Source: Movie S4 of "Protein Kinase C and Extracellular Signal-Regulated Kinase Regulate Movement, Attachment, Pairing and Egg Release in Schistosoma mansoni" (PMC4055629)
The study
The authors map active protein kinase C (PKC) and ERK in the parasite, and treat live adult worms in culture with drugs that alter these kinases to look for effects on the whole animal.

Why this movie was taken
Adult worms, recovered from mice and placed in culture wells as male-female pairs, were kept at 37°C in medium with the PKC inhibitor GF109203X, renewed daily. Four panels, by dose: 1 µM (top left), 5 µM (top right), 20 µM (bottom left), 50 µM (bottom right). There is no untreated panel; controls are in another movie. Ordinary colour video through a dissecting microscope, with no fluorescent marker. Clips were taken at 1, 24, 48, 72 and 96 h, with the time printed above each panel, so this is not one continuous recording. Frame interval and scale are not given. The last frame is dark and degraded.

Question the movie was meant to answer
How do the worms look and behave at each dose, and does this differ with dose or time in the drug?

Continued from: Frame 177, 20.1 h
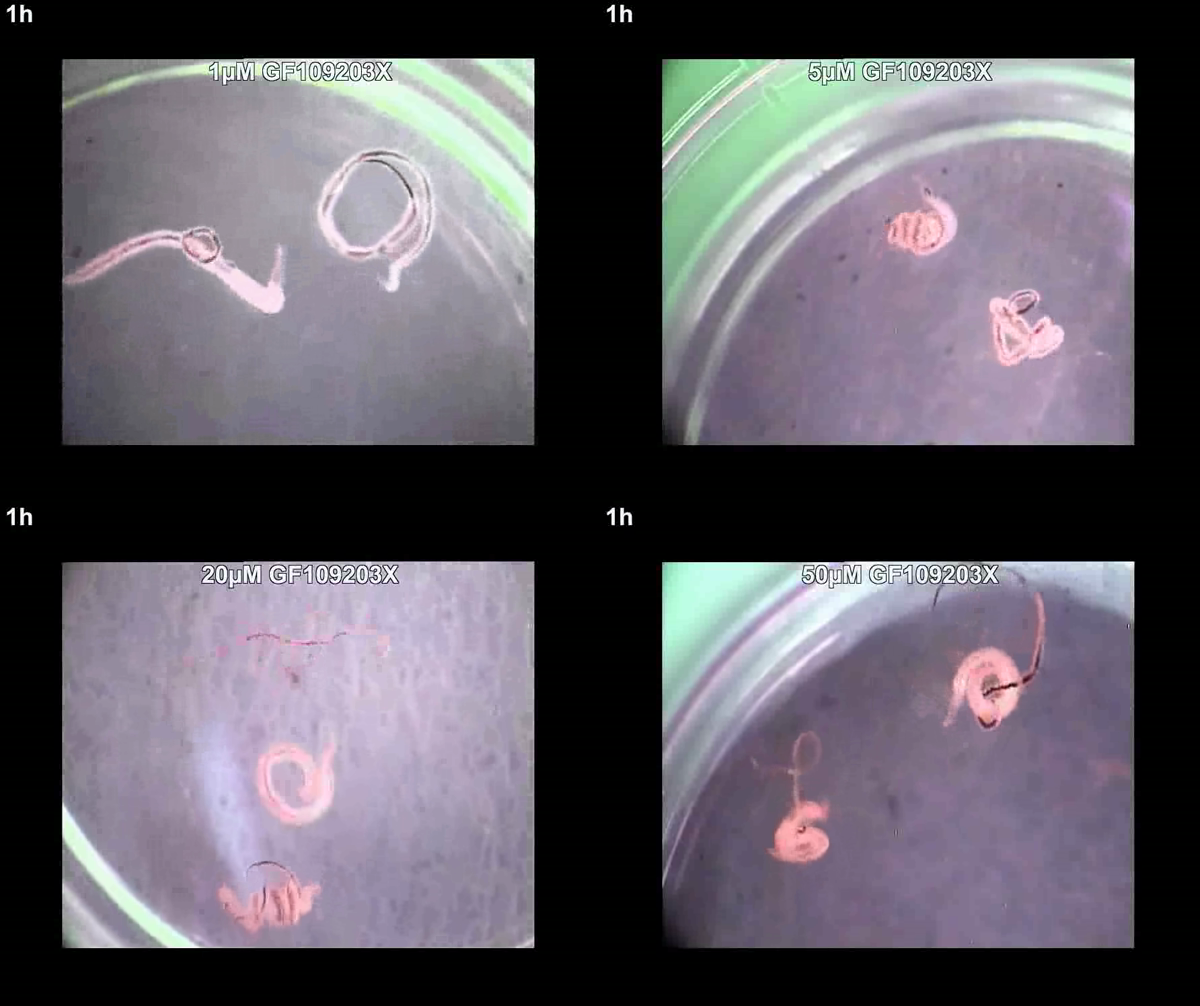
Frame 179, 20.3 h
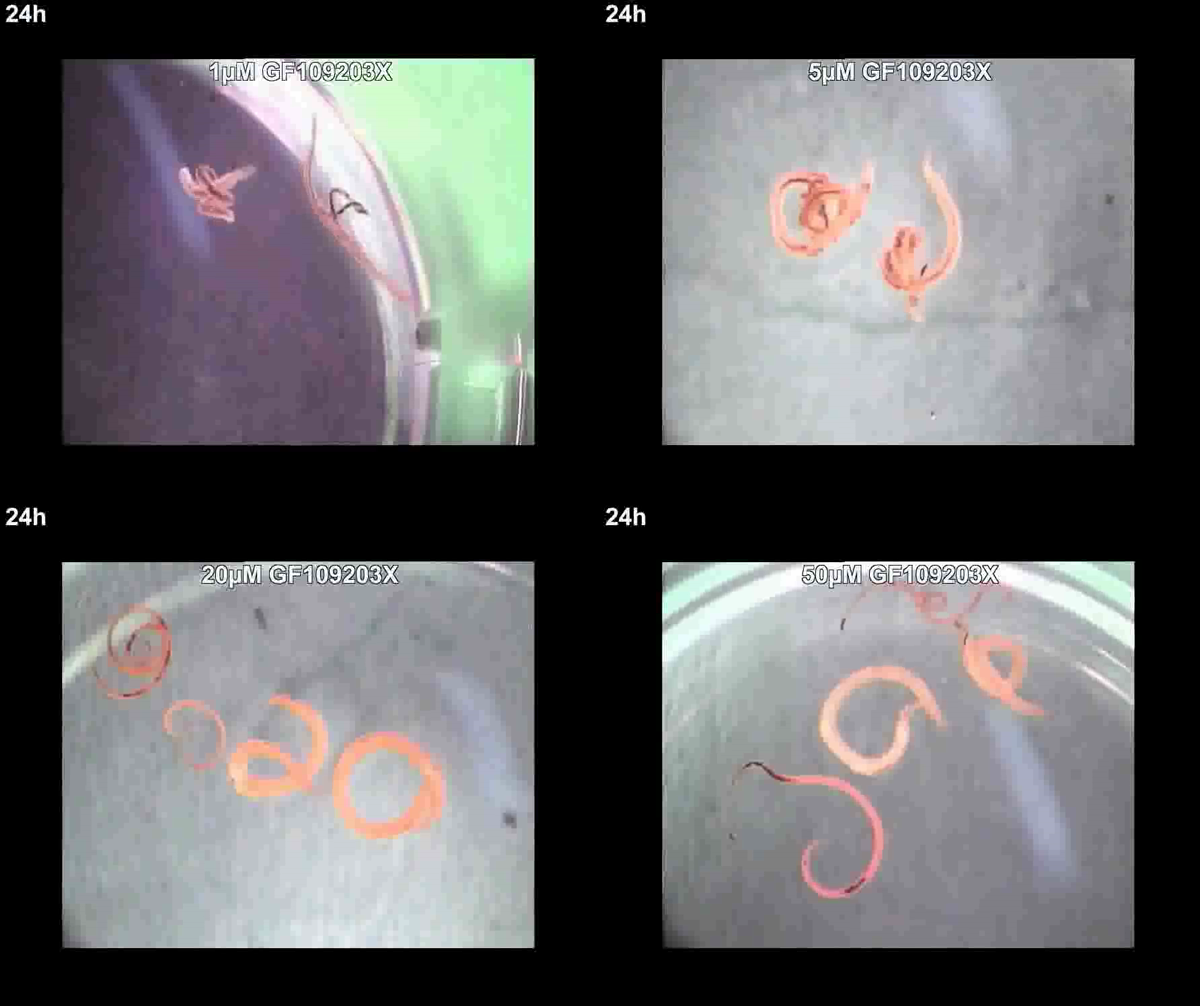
The pairing bond has failed at the two higher doses by 24 h in the inhibitor. The clock has jumped from 1 h, so the separations themselves were not filmed. At 20 µM, two broad males, one looped and one a near-closed ring, lie apart from two slender worms, probably both females, so both couples appear to have split. At 50 µM, one male and one female lie separately in open curves; the other female is mostly outside her looped male but may still touch him. At 1 and 5 µM the couples remain joined, though one 1 µM female has a dark loop outside her extended male.

A male needs sustained muscle tone and sensory contact to keep his canal closed around her, so kinase inhibition probably weakens that hold, either directly or through general drug stress. The 20 µM males' wide, smooth curves could reflect altered tone, but this single view of them cannot show whether they still move.

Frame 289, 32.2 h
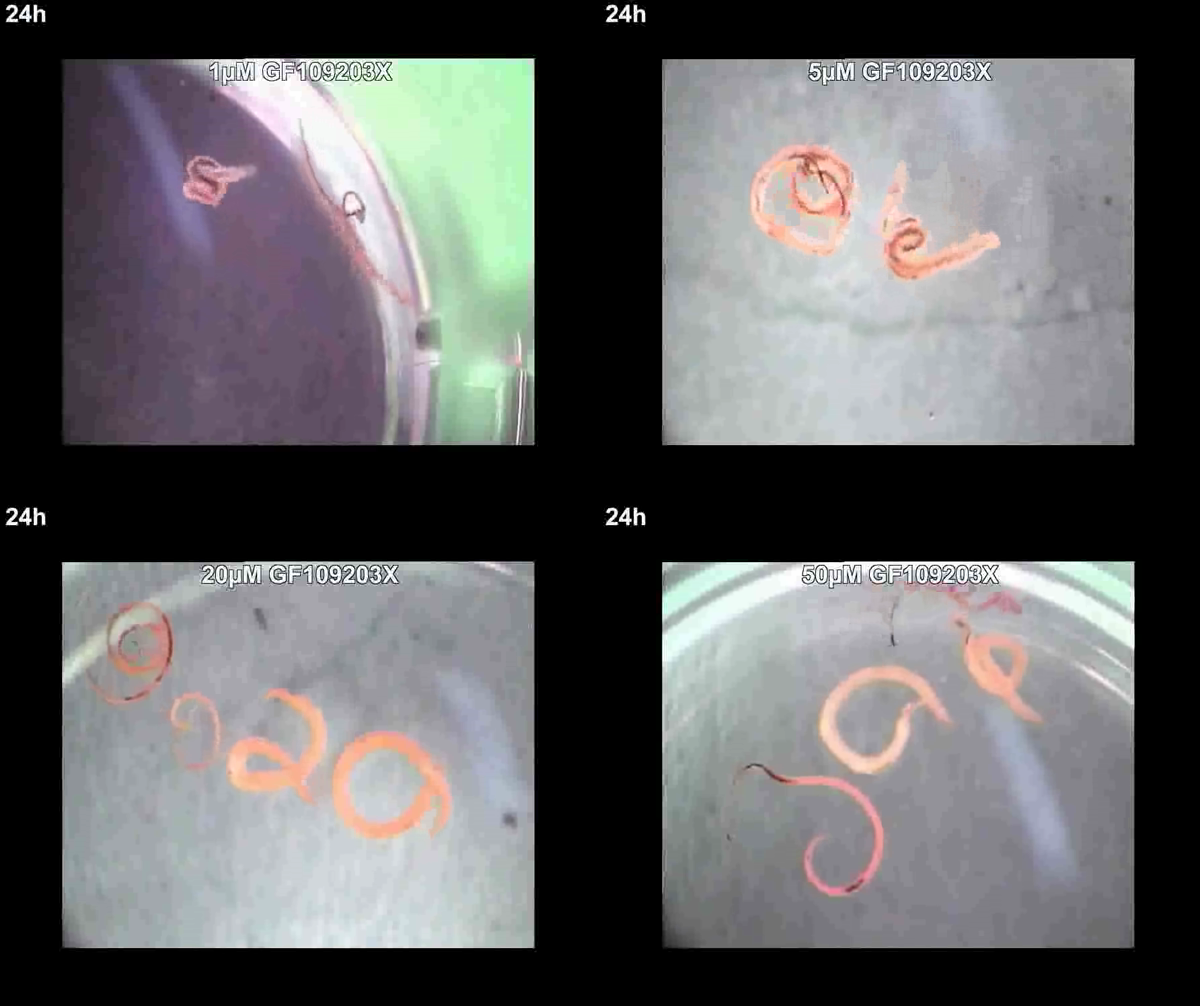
By 24 h in the inhibitor, movement itself has fallen with dose, on top of the loss of pairing. The clock stays at 24 h, so this is one short stretch of a clip. At 5 µM the neuromuscular system still drives whole-body bending: one male sweeps his raised end down and outward while his bunched coils reorganise into a spiral and another end emerges, and the neighbouring couple opens into a wider ring with the female still inside. At 1 µM, one couple recoils and the other female reshapes her exposed loop.

At 20 µM, one male holds his ring until late, then swings one end free, so his smooth curve is not complete paralysis; the other barely moves, and the smaller slender worm slowly reshapes her curve. At 50 µM both males and the lone female are almost frozen in open curves, while the other female still swings her dark end. Higher doses probably impair excitation or contraction, though general toxicity could do the same. Residual movement suggests the worms are at least partly alive.

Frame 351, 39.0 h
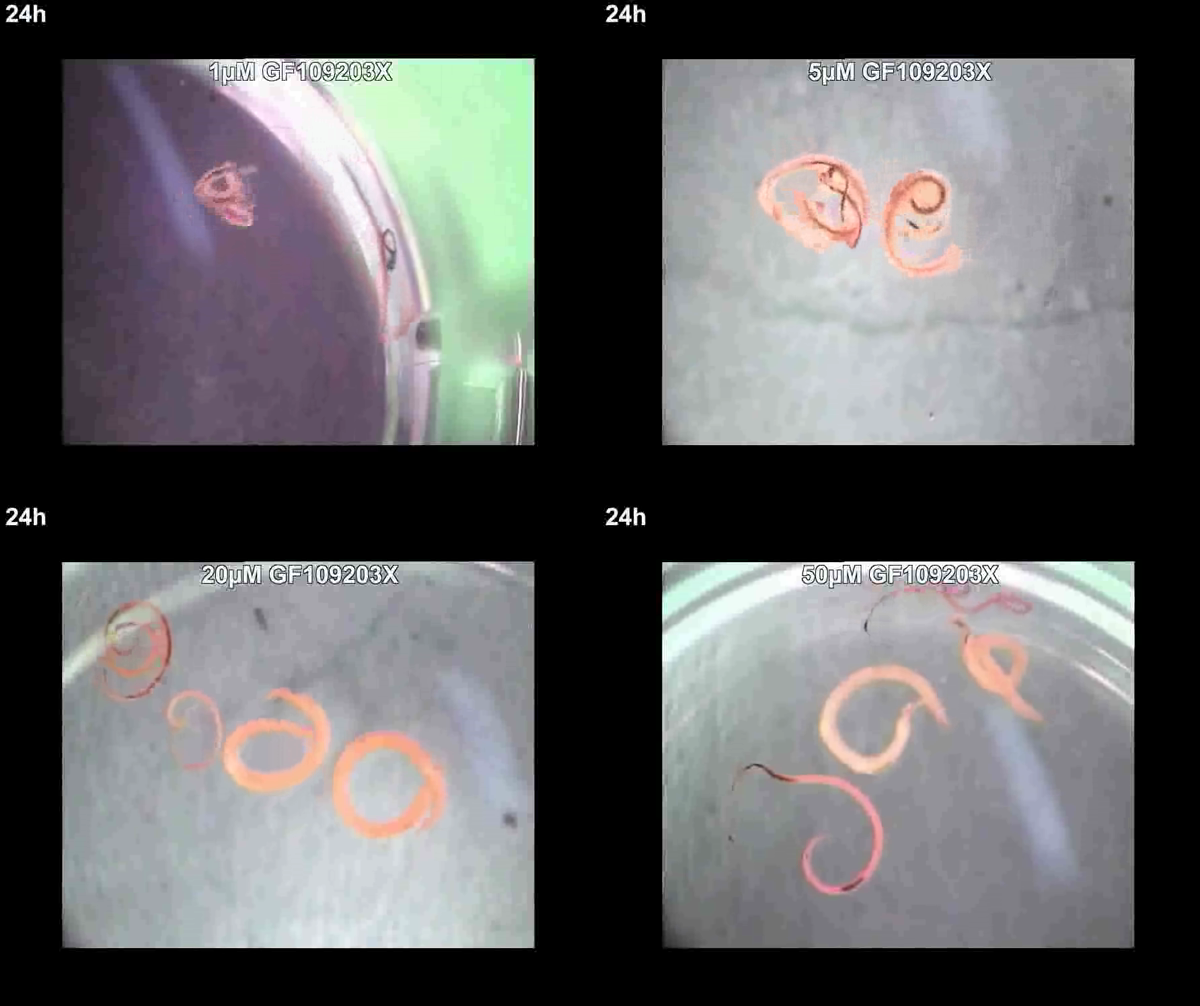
At 24 h, neuromuscular activity still grades with dose, and 1 µM worms can apparently still travel. The clock is unchanged. The extended couple at 1 µM shifts steadily along the well wall, with the female's exposed loop moving along too, probably because the worms are crawling, although drift is possible. The other couple refolds in place. At 5 µM, one male folds his free arm back on itself, then reshapes his whole body around a tight coil, while the neighbouring couple's ring becomes angular with the female still inside.

At 20 µM, one male holds his open double curve, then closes it fairly abruptly into a ring; the other later tucks his free end against his ring. So both males there can still contract, and I underestimated the less active one. At 50 µM, both males and the lone female stay frozen while the other female keeps swinging her dark end. Inhibition or toxicity therefore probably affects individuals unevenly, leaving some motor output intact.

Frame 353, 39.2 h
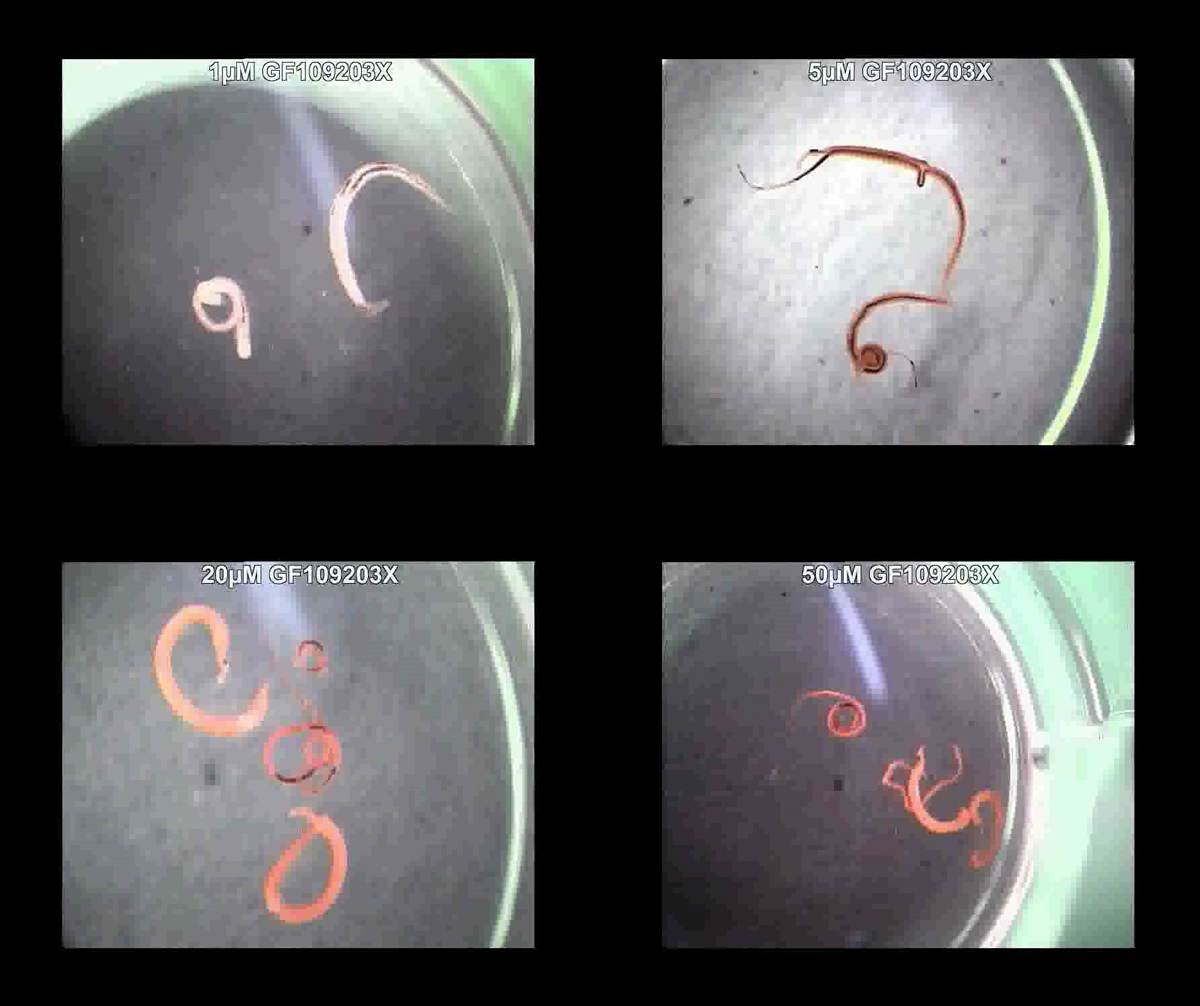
The dose-graded loss of pairing persists in what is probably the 48 h clip: the scene has cut to a new recording with no clock showing, so the changes between clips were not filmed. At 1 µM both couples still seem joined, one curled and the other in an open arc with the female's dark line along the male. At 5 µM one couple is now stretched long and slender, showing that longitudinal muscle can still relax, while the other has an extended arm but still winds its far end into a tight spiral. Both females seem held, although their thin ends, and a small loop from one, protrude; untreated couples show protruding female ends too, so this alone does not mean a failing grip.

At 20 µM the two broad, curved males remain apart from two slender, coiled worms, so these couples have probably not re-paired. At 50 µM one slender worm forms a ring with a trailing end, while the other seems draped around a male without clear enclosure, so contact may be entanglement. Postures there differ from 24 h, but daily medium changes could have moved the worms, so this does not prove recovered movement.

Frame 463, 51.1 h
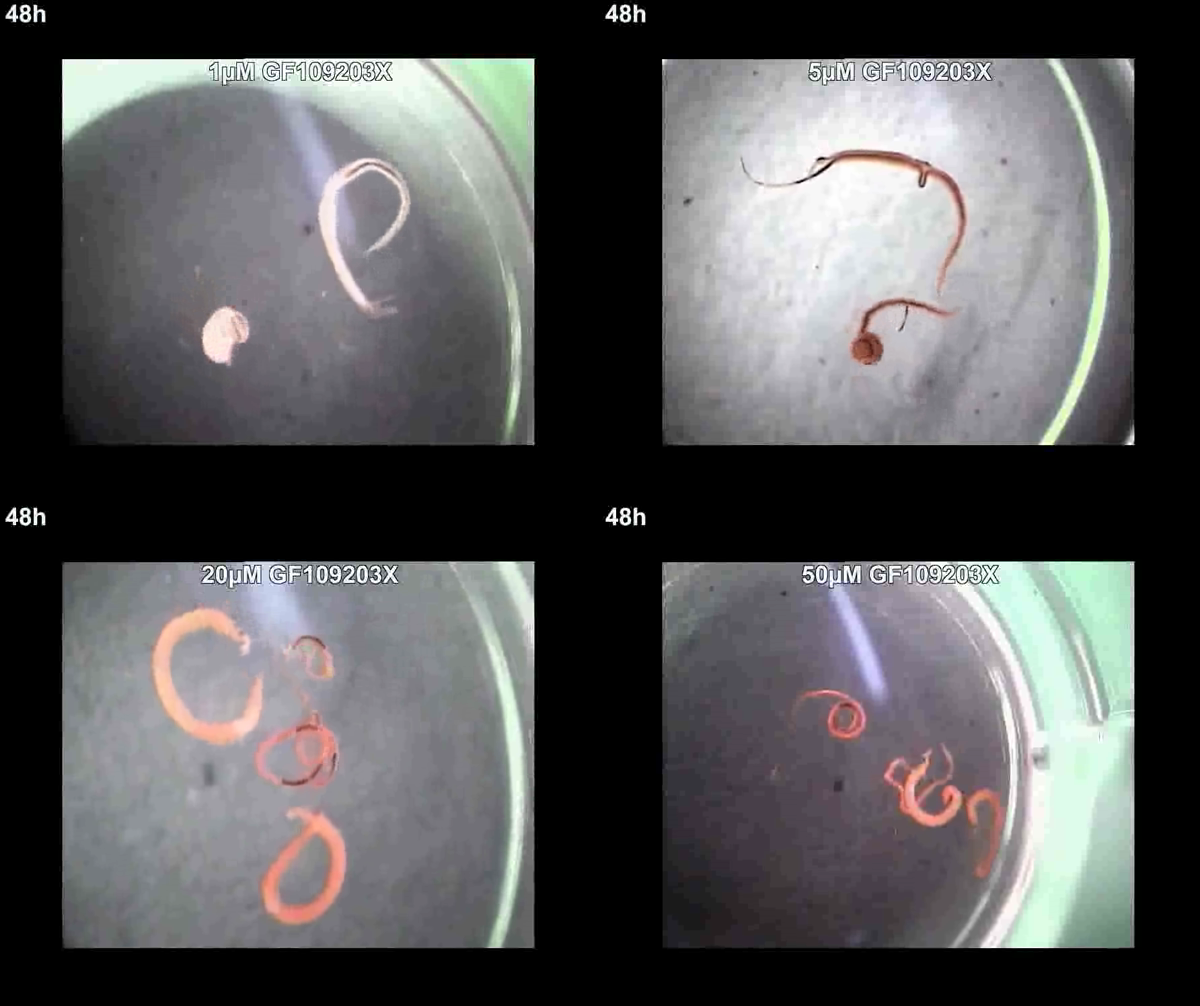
By 48 h, now confirmed by the clock, body-wall muscle still works at every dose, but vigorous whole-body coiling is clearest at 1 µM. There, one couple sweeps out a free arm, straightens it, then winds quickly into a compact ball, while the other male steadily bends his slender half inward into a loop. Both females seem to stay with their males, so grip and bending remain coordinated.

At 5 µM the neuromuscular response is uneven: the lower couple loosens and rewinds its spiral as the female's thin end shifts position, whereas the upper couple hardly moves. At 20 µM one male unbends his hooked end and holds a wider C, and a female later enlarges her small loop; the other male's ring barely changes. At 50 µM the male with the slender worm draped over him slowly rolls his free end into a tight hook, while the male beside the wall straightens his bent tip and otherwise stays still; the slender ringed worm remains frozen. Sparse, local bending suggests impaired motor drive or general toxicity, not complete paralysis; no re-pairing is visible.

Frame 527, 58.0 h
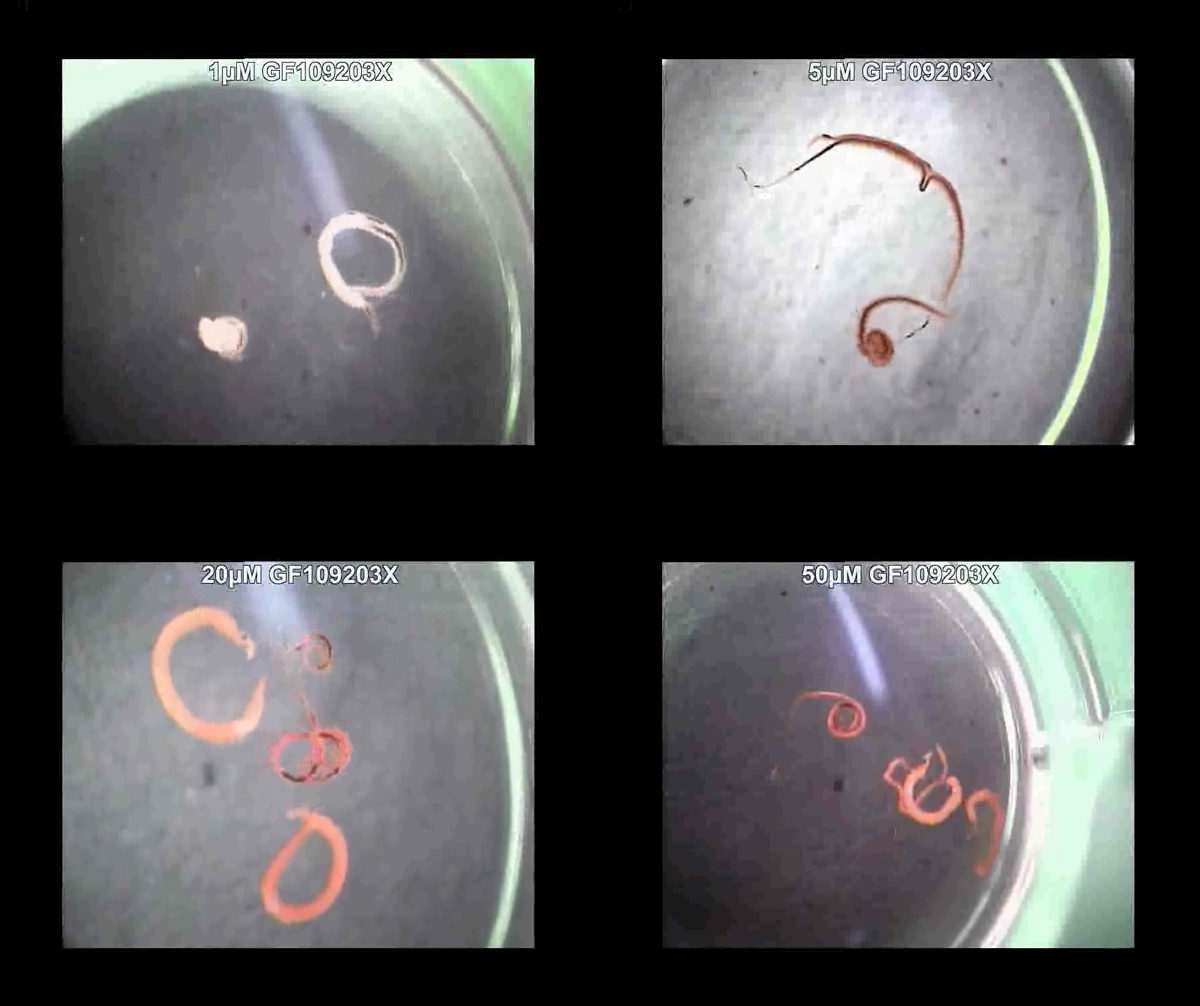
At 48 h, the difference between doses lies mainly in the males: the 1 and 5 µM males still bend long stretches of body, while the 20 µM males barely move. The clock has just vanished, but the worms are continuous with the 48 h clip. At 1 µM, one male draws his slender half steadily inward from an open hook to a closed ring and then shortens the figure, probably through sustained longitudinal contraction along one side. The balled couple only shifts in place.

At 5 µM, the upper male gradually arches as his partner's thin end swings, so his earlier stillness was a pause. The lower male loosens his coil and raises his free arm while his partner's thin end swings outward.

At 20 µM, the slender worms, probably females, tighten their loops, so males may be more affected there. At 50 µM, the male nearer the centre uncurls his hooked end, but the ringed slender worm stays frozen. Separated worms show no re-pairing.

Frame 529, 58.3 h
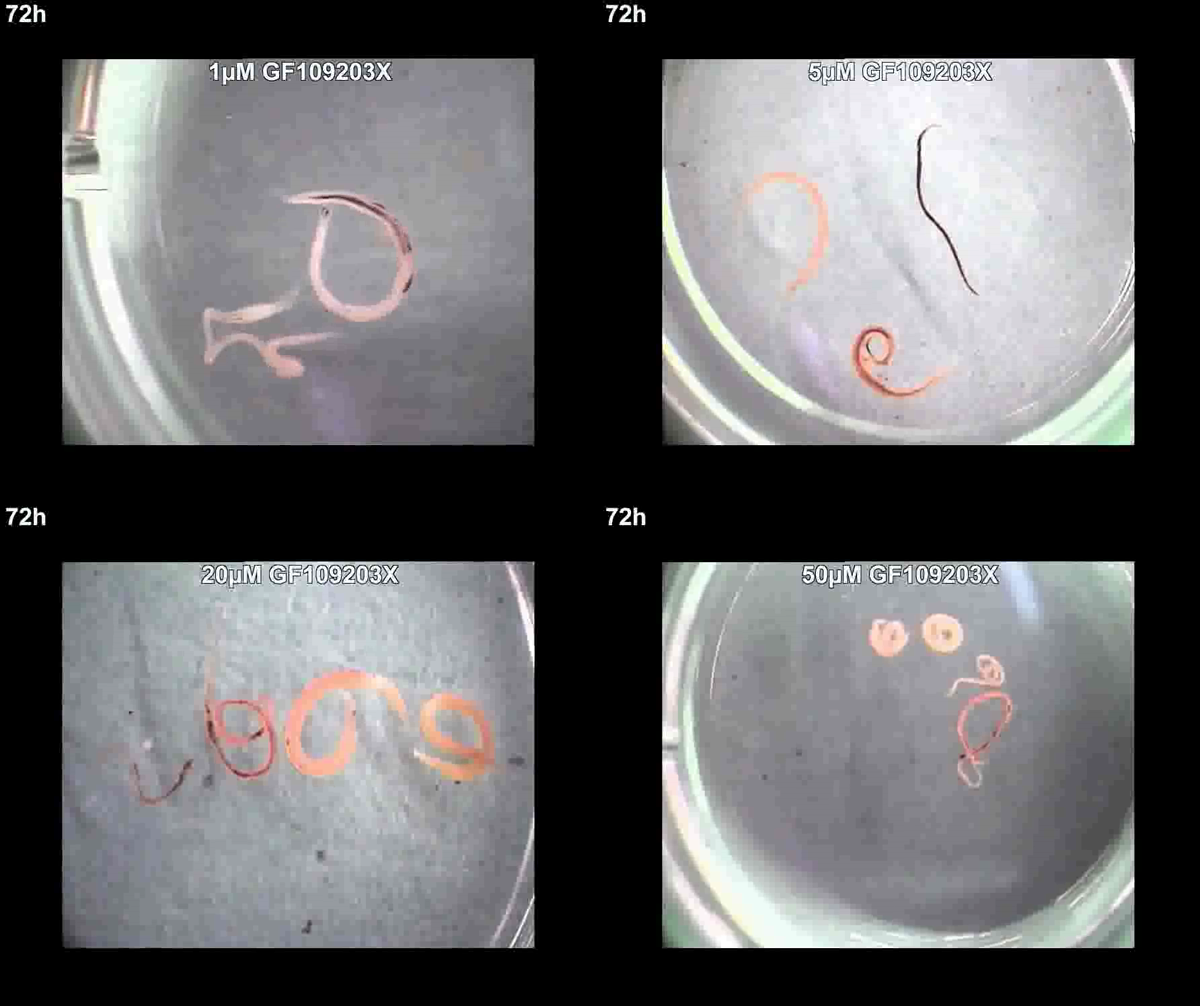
By 72 h in the inhibitor, loss of pairing has reached 5 µM. There a slender female, dark along her gut, lies nearly straight and free of a pale, curved male, while the other couple stays coiled with her dark line inside his body. A male's hold therefore probably fails later at lower dose, although the separation fell between clips and handling could have helped. At 1 µM one female still runs along her male; the other visible worm, broad and pale like a male, is stretched into a zigzag, and no dark gut marks a partner in his canal.

At 20 µM both broad males and both slender worms remain apart. At 50 µM all four worms are separate, so the contact at 48 h was probably not a lasting re-pairing. Both males there have changed from open curves to tight, flat coils, suggesting strong shortening of longitudinal muscle along one side; whether this is reversible cannot be judged yet. The females' gut pigment is patchy, perhaps from reduced feeding or regurgitation.

